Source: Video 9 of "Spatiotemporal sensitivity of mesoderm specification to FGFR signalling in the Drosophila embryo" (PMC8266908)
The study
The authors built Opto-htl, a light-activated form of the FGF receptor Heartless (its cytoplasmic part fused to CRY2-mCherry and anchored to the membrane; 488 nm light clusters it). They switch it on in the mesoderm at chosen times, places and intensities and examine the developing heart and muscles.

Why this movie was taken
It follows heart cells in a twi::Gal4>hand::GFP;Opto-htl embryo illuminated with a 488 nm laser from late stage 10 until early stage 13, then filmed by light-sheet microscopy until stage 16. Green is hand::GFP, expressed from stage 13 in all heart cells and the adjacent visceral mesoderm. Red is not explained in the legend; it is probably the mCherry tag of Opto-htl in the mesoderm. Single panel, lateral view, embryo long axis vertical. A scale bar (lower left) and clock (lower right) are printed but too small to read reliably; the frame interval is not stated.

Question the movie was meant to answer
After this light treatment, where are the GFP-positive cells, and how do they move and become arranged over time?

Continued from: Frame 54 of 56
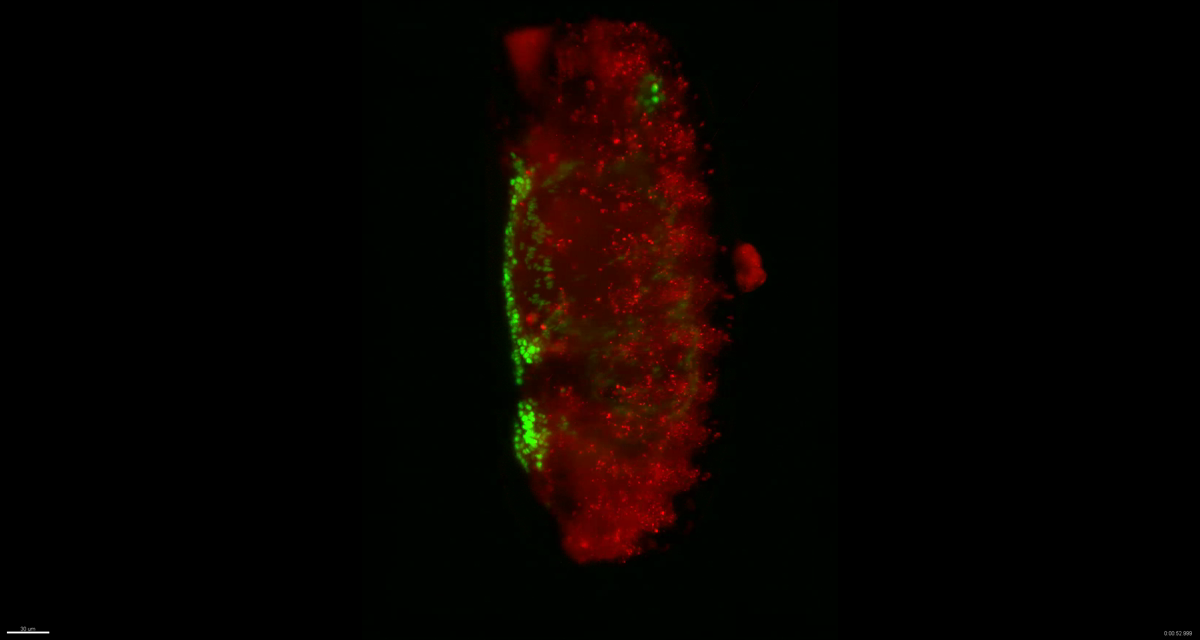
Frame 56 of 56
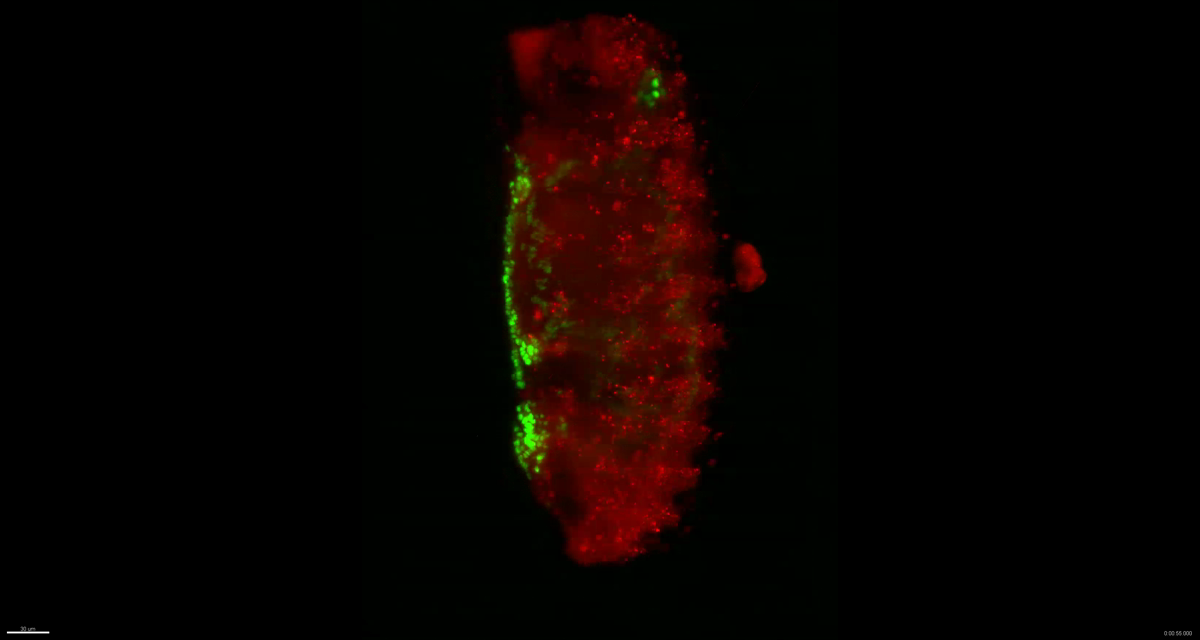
The heart cells have nearly stopped moving on this side, as expected once the rows have come together at the midline. The middle row and posterior block shift by less than 1 µm, although two frames are too few to show that migration is complete. The block stays compact. The thin anterior tip reaches slightly farther forward, by less than one cell diameter, and part of that is the whole body shifting. The gap between the near middle row and the posterior block stays open with no near-row cell bridging it, so late assembly does not repair the break seen early on.

This side therefore ends with heart cells that reached the dorsal edge and mostly aligned, but formed an interrupted row. That is consistent with unpatterned Heartless signalling disturbing allocation or placement. A dark-kept embryo of the same genotype in this study formed paired files without a comparable break in the stretch filmed, which supports a light effect. Yet the opposite row of the present embryo is unbroken, so the same treatment does not break every row, and one embryo cannot exclude a chance defect.

The dorsal visceral strip dims a little further, continuing its earlier fading.

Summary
Cardioblasts and pericardial cells normally form a row along each dorsal mesodermal edge, then migrate dorsally as the epidermis closes, and the two rows join into the heart. Here Opto-htl was clustered throughout the mesoderm beforehand, and imaging GFP with 488 nm light probably kept clustering it. The clock advances one unit per frame and gives no real interval, so I give frame numbers.

At frame 1 a few scattered heart cells report Hand. By frame 13 many more do, in uneven groups with a gap ahead of the posterior group. The groups advance over the yolk, and the middle ones nearly join by frame 27. From frames 27 to 41 the middle and anterior cells align into a thin file, probably through neighbour adhesion, while the posterior group first lags and then catches up. The opposite row's tail appears at about frame 40 and its middle by frame 48. By frames 54–56 the rows lie close together and movement nearly stops. A break about four-fifths of a segment long remains in the near row. Meanwhile the visceral mesoderm separates into strips from about frames 21–24, probably as it stretches around the midgut, and gradually fades.

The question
The movie answers this well for one side. After treatment, GFP-positive heart cells lie between yolk and visceral mesoderm in clumps and short chains (frame 13). They move dorsally, largely keeping their order along the body, and most align locally (frames 27–41). They end as a narrow middle file and a compact posterior block at the dorsal edge, with a gap of about 25 µm between them (frames 48–56). Late, dimmer cells roughly halve the visible gap. The dorsal view of the same embryo shows that these belong to an unbroken opposite row: the rows pair along the middle, and the detached block reaches that row near its posterior end, leaving a hole beside the gap. Cell types and lumen remain unresolved. A dark-kept embryo shows no such break in the stretch filmed, but one embryo with one broken side cannot settle the cause.

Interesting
First, the near-segment size of the gap suggests that about one hemisegment's heart cells were lost or misplaced. Hearts with missing hemisegments also occur when Forkhead factors that regulate Heartless and Frizzled are removed (PMC4725337), whereas activated Heartless can expand Eve-positive pericardial cells (PMC3634451), so loss here is not a simple prediction. The mesoderm beside the gap is also poor in probable mCherry signal, already mildly at frame 13 and strongly by frame 56. Dorsal muscle may be missing too, but the unbroken flank has a smaller dark patch at a similar level, so my confidence is low. Staining Tinman, Even-skipped and muscle myosin in many treated and dark embryos would test it.

Second, the posterior group reaches the dorsal edge although cut off from its row, so migration does not need a continuous row on the same side. I am fairly confident of this; the group could still be carried by the epidermis. Epidermal and cardioblast markers, plus ablating a few heart cells in controls, would separate the two.

Third, a small GFP-positive cluster appears in the ventral head by about frame 20, then brightens and shifts roughly 20 µm forward by frame 49. It is probably the garland nephrocytes, which express hand-GFP (PMC1891290), because the untreated control shows a similar ring ahead of the gut. It is therefore unlikely to be caused by the light; a nephrocyte marker would confirm it.

